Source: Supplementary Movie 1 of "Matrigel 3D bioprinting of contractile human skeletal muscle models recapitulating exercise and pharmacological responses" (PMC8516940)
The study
The authors print primary human skeletal muscle precursor cells suspended in pure Matrigel as dumbbell-shaped models on agarose in 24-well plates. Two short tube posts cut from pipette tips are inserted by hand, one in each end of the dumbbell. The cells are then kept in differentiation medium, and the models are tested as muscle tissue for drug screening.

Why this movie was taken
It is the recording under electrical pulse stimulation (EPS), without added drug; a companion movie shows a control model given a myosin inhibitor. The cells are from a 17-year-old donor, differentiated for 17 days. Stated EPS settings: 1 ms pulses at 25 Hz for 300 ms, 400 mA. The custom stimulator is a circuit-board plate lid with two U-shaped platinum electrodes per well, parallel to the model's long axis. Single view, apparently by stereo microscope with ordinary light; there is no fluorescent marker, and colours report nothing. No clock or scale bar is visible; frame interval is not stated. Posts are about 0.9 mm in diameter.

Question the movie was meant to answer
Does the model change shape or position during electrical stimulation, and if so, where, when and how much?

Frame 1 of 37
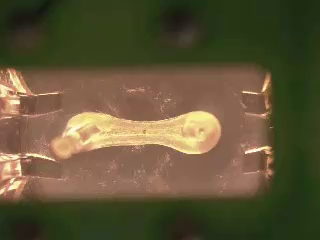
This is a small engineered human muscle held between two posts. Muscle precursor cells printed in Matrigel should, after 17 days of differentiation, have fused into multinucleated myotubes packed with actin and myosin. In such cultures, cell traction and the pull between anchors typically compact the gel and align the myotubes. The slender waist with faint lengthwise streaks between two bulbous ends fits that, although the dumbbell was printed in this shape and ordinary light cannot identify myotubes or sarcomeres.

The experiment probes excitation–contraction coupling. Each pulse should depolarise the myotube membrane, triggering calcium release from the sarcoplasmic reticulum, and calcium then lets myosin pull on actin. At 25 Hz, the roughly seven or eight pulses in 300 ms should come faster than immature myotubes relax, so twitches should sum into one sustained pull. No nerve is needed.

The tissue is probably at rest, but one frame cannot prove it. One post is seen nearly end-on within its rounded end; the other leans strongly, its blurred top projecting beyond the tissue. Resting tension or hand insertion could explain that lean. If the muscle shortens, the ends should approach each other, and a loosely held post may swing or slide.

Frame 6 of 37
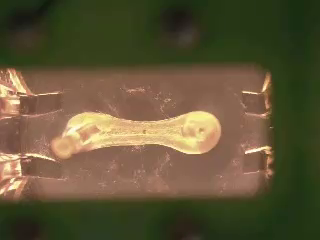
The muscle holds still over these six frames: its two ends keep their spacing, the waist keeps its width, and neither the leaning post nor the upright one shifts. This strengthens the earlier guess that the tissue is at rest. The myotubes are probably sitting at low cytosolic calcium, with troponin and tropomyosin keeping most myosin heads off actin. Any remaining tension would be steady passive pull from the matrix and the cells' own cytoskeleton.

No spontaneous twitch shows either, although cultured myotubes can fire on their own, so this stretch gives a quiet baseline for judging later movement. The stillness also means the post's lean is a standing posture here and not a swing caught in progress. With no stimulus marker or frame interval, stillness cannot separate a period before the pulses from pulses too weak to shorten the tissue visibly; before the pulses seems likelier.

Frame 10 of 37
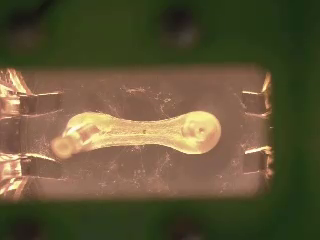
The muscle stays mechanically quiet through frame 10. Its rounded ends keep their spacing, the waist keeps its width, and a dark speck embedded mid-waist holds its place, so the tissue is neither shortening as a whole nor visibly pulling one stretch of itself toward another. Both posts also keep their positions. The slightly crisper surface texture at frame 10 comes without any movement of the outline and is probably video compression rather than myotubes tensing.

The quiet baseline now spans ten frames, with no spontaneous twitch and no slow creep, so passive tension and the resistance of the posts and substrate appear balanced on this timescale. The myotubes are most likely still unstimulated. An isometric contraction, with force rising against fixed ends, would also leave the length unchanged, but the hand-placed posts look unlikely to be rigid enough to hide a strong pull completely.

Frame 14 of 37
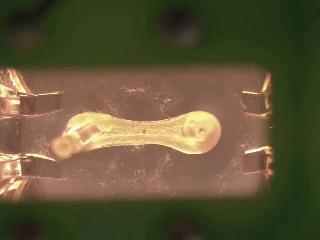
The muscle still does not move through frame 14. The ends keep their spacing, the leaning post keeps its angle, and the speck in the mid-waist stays level with the same debris on the substrate beside it. No frame in between shows a brief twitch that came and went, so the myotubes are neither pulling the ends together nor sliding the tissue over the agarose.

The simplest reading remains that the pulse train has not yet reached the myotubes and their cytosolic calcium is low. A 25 Hz train strong enough to fuse twitches should hold a pull for roughly the length of the train, which would be hard to miss unless frames are widely spaced. Subthreshold stimulation or force too small to move the posts cannot be excluded. The longer baseline mainly means that any later displacement can be credited to active contraction rather than slow creep or drift.

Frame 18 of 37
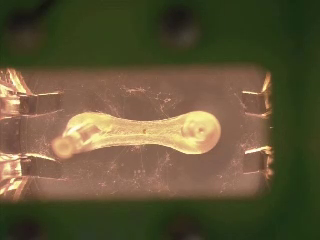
The muscle rests through frame 17 and then makes its first, very small pull at frame 18. Both ends move inward together: the leaning post's free top by about 2% of its width and the upright post by slightly less. These steps are only about 10–20 µm, but they are several times the jitter of the resting frames. They point in opposite directions while the debris on the substrate stays still, so this is shortening and not drift.

Being so slight fits the start of a contraction. Depolarisation and calcium release come before force, and the earliest cross-bridges must take up slack in the soft matrix and in the elasticity in series with the myotubes before the posts move appreciably. Both anchors respond in the same frame, so the pull probably begins along the whole tissue at once, as expected when a field depolarises all the myotubes rather than when a spontaneous twitch spreads from one end. With one frame of movement, its size and cause remain open.

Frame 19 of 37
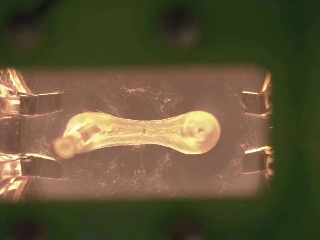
The muscle is now shortening quickly and pulling both anchors inward. The free top of the leaning post swings toward the waist, reaching nearly a tenth of its own width from rest. The tissue at its base moves about half as far, and the upright post moves toward the waist by about the same amount as that base. The waist begins to widen slightly. The mid-waist speck and the debris stay nearly put, so neither stage drift nor sliding of the whole tissue explains this.

Pulses have most likely depolarised the myotubes, and released calcium is letting myosin heads cycle on actin. Equal travel at the two anchored ends means the force is balanced along the tissue. The leaning post's top moves furthest probably because it projects well beyond the tissue and acts as a lever, so its travel overstates tissue shortening.

With no stimulus marker a spontaneous contraction remains possible, although in other engineered human muscle such contractions are rarely seen beyond two weeks of differentiation (PMC4337710). One step cannot show whether twitches are already summing.

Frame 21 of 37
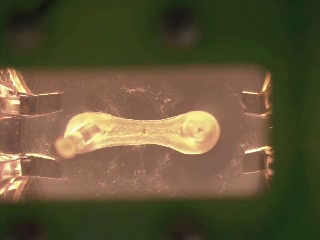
The muscle keeps shortening, still drawing both ends toward the middle. The leaning post's free top moves further inward through frames 20 and 21, adding about 7% of its width. The tissue around its base and the upright post follow by about half that, nearly equally. The mid-waist speck stays almost put, as expected at the balance point of a tissue pulled in from both ends.

The waist also thickens, by about 4% compared with rest. A muscle contracting at constant volume must widen as it shortens, so this fits active shortening along the tissue better than posts simply tipping over. The widening is close to the smallest change the recording can show, so its exact value is uncertain.

The pull grows without visible relaxation, but in smaller steps than at first. That fits twitches summing: in other engineered human muscle a single twitch takes about 75–107 ms to peak (PMC9745484), well beyond the 40 ms between pulses here, so each release of calcium should add to the last. A single slow twitch sampled on its rising phase would look the same, because the frame interval is unknown.

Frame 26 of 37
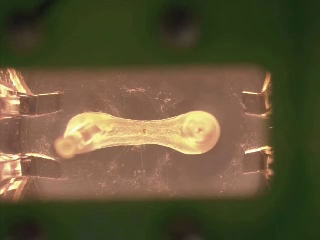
The muscle reaches its greatest shortening and starts to let go. The ends keep drawing in through frame 22, the tissue stays at its shortest through about frames 22 to 24, and both anchors then move back outward, slightly at 25 and clearly at 26. By frame 26 the leaning post's top has lost about a fifth of its inward travel and the upright post over a quarter. At the peak the two anchored ends are about 3% closer together than at rest, and the waist is still widened.

This is a rounded peak with a short top, not a long plateau. A brief fused contraction would give it: successive pulses hold cytosolic calcium high, the pull comes into balance with the posts and matrix, and force falls once the pulses stop. A single slow twitch would also give a rounded peak, so the shape alone does not prove fusion. No pulse-by-pulse ripple is visible, but filming near 25 frames per second could hide a 25 Hz ripple. At that guessed rate, onset to the first loss of shortening takes roughly 0.25 s, close to the 300 ms train.

Both ends reverse together, so active force was probably holding them in; a post that had slipped would stay put.

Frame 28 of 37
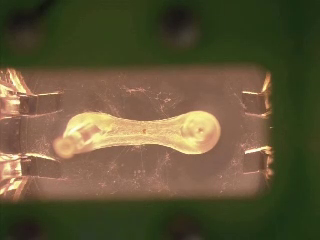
The muscle is relaxing and lengthening, and over frames 27 and 28 the release is at its fastest. The leaning post's free top moves outward by about 5% of its width, and the upright post moves outward in step. By frame 28 both have given back roughly half of their peak travel. The mid-waist speck stays nearly put and the waist narrows toward its resting width, so the tissue is lengthening from the middle rather than drifting.

The pulses have probably stopped. SERCA pumps would then return calcium to the sarcoplasmic reticulum, troponin would lose its calcium, and myosin heads would detach without reattaching. Muscle cannot push, so the stretch must come from elastic energy stored in the posts, agarose and matrix during the pull.

This return further weakens the slipped-post alternative. Half the travel is lost about four frames after the peak ends, about 160 ms if filming was near 25 frames per second, a guess. Single twitches in other engineered human muscle relax halfway in about 100–146 ms (PMC9745484), so the pace would be plausible for calcium removal. Force fading during continued pulses remains possible.

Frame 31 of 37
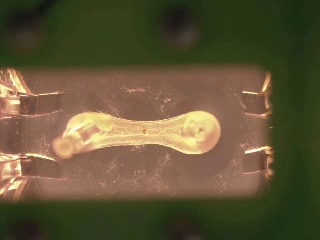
The muscle continues to relax, and its lengthening slows with each frame. From frame 28 to 31 the leaning post's free top moves outward by about 5% of its width and the upright post by about 2%, in step as fractions of their peak travel. The mid-waist speck stays nearly put and the waist is back close to its resting width. About a quarter of the peak inward travel remains at both anchors, so recovery is well advanced but not complete.

Relaxation is clearly slower than the pull. The tissue gained half of its peak shortening within about two frames but needed about four to lose half of it, and it is now in a slow tail. Falling calcium and detaching cross-bridges probably set the early pace. The tail could reflect lingering calcium, expected if SERCA pumping is still immature, or viscous drag in the Matrigel as stored elastic energy runs out; this view cannot separate them.

The large, matched return at both ends makes a lasting slip of one post unlikely as the main cause of the displacement and favours reversible active force.

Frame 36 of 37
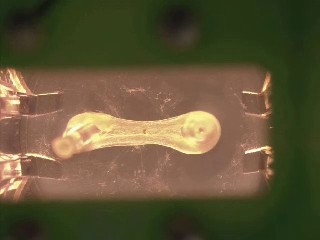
The muscle finishes relaxing and comes to rest slightly shorter than it started. Both ends creep outward by a small further amount until about frame 33 and then hold still through frame 36. The leaning post's top and the upright post each stop with just under a fifth of their peak inward travel left, while the debris on the substrate has not moved with them. Cytosolic calcium is probably back near its resting level, with most myosin heads off actin and passive tension again balanced by the anchors.

The remaining offset is tiny, about 3% of a post width at the leaning top, but it is similar in proportion at both ends. That argues against one post having slipped. Unfinished recoil of a viscoelastic matrix, or a little lingering active tension, would draw in both ends together.

No second contraction or spontaneous twitch follows. A single event between quiet stretches fits one pulse train better than random twitching, though without a stimulus marker the timing cannot prove that the pulses caused it.

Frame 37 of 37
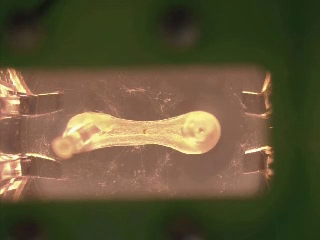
The muscle stays at rest in the final frame, with both posts and the mid-waist speck where they were at frame 36. The myotubes show no second pull before the recording ends.

The tissue did move, once and largely reversibly. It shortened from frame 18 to about 22, stayed shortest to about 24, had lost half its shortening by 28 and settled by about 33, slightly short of its starting length. With posts about 0.9 mm wide, the leaning post's free top travelled very roughly 0.15 mm and the upright post about 0.08 mm. Leverage probably inflates the first figure; about 3% shortening between the anchored ends is the better measure of the tissue, and it is not a force.

Rise and release fit calcium-driven cross-bridge cycling, but neither calcium nor myosin is seen here. In the companion recording with the myosin inhibitor blebbistatin, neither post nor the waist moves detectably, which fits active myosin causing this displacement. That supports the reading without proving it, because the companion does not show when, or whether, pulses were delivered.

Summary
This is an engineered human muscle whose myotubes should shorten when pulses depolarise them, release calcium from the sarcoplasmic reticulum and let myosin pull on actin. The movie shows movement only; it does not show calcium, sarcomeres or the pulses. The tissue rested through frame 17. From frame 18 it shortened, fast at first and then more slowly, drawing both ends inward at the same time, swinging the leaning post's free top toward the waist and thickening the waist slightly. It was shortest at about frames 22–24, a rounded peak that fits a brief fused contraction at 25 Hz but does not exclude one slow twitch. Lengthening began at about frame 25, was half complete by 28 and had ended by about 33, presumably as SERCA pumps removed calcium, cross-bridges detached, and the strained posts and matrix recoiled. Both ends stopped slightly inward of where they started and stayed there to frame 37. No frame interval is given; at about 25 frames per second, a guess, onset to first release would take roughly 0.25 s, close to the 300 ms train.

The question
Yes, the model changes shape and position once, slightly and largely reversibly. Frames 18–22 show the pull, 22–24 the peak and 25–33 the return. The leaning post's free top moves most, a little under a fifth of its width, very roughly 0.15 mm. The upright post moves about half as far, around 0.08 mm, much like the tissue at the leaning post's base, and the mid-waist stays nearly put. The anchored ends come about 3% closer together and the waist widens by about 4%, near the limit of detection. Millimetre values are rough, because the post size is the only scale and leverage inflates the leaning post's travel. The movie does not give real times or prove that stimulation caused the event, since pulse timing is not shown. The companion recording with the myosin inhibitor blebbistatin shows no detectable movement, which supports myosin as the source, but it does not show that pulses were delivered.

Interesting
First, the shortening is symmetrical. The two anchored ends start, peak and reverse nearly together, and each half of the tissue shortens by about 3% around a nearly still middle. The extra travel is at the leaning post's free top, probably through leverage. This suggests myotubes pulling along the whole length rather than one strong region. I am fairly confident of the symmetry, less of its cause. Tracking surface beads and staining sarcomeres along the length would test it.

Second, relaxation is slower than the pull: half the shortening is gained in about two frames and half is lost in about four, with a tail beyond. Slow calcium reuptake by immature SERCA, or viscous drag in Matrigel, could explain it. Confidence in the difference is good, in the cause low. High-speed force and calcium recording, with and without partial SERCA inhibition, would separate them.

Third, recovery is incomplete within the recording. Just under a fifth of the peak travel remains at both ends for the last few frames. Because both ends share it in proportion, slow matrix recoil or residual active tone seems likelier than a slip of one post. Confidence is moderate, as the offset is small. Longer recording over repeated trains, then myosin inhibition, would help: matrix creep should fade with time, tone should vanish with the inhibitor, and slip should remain.

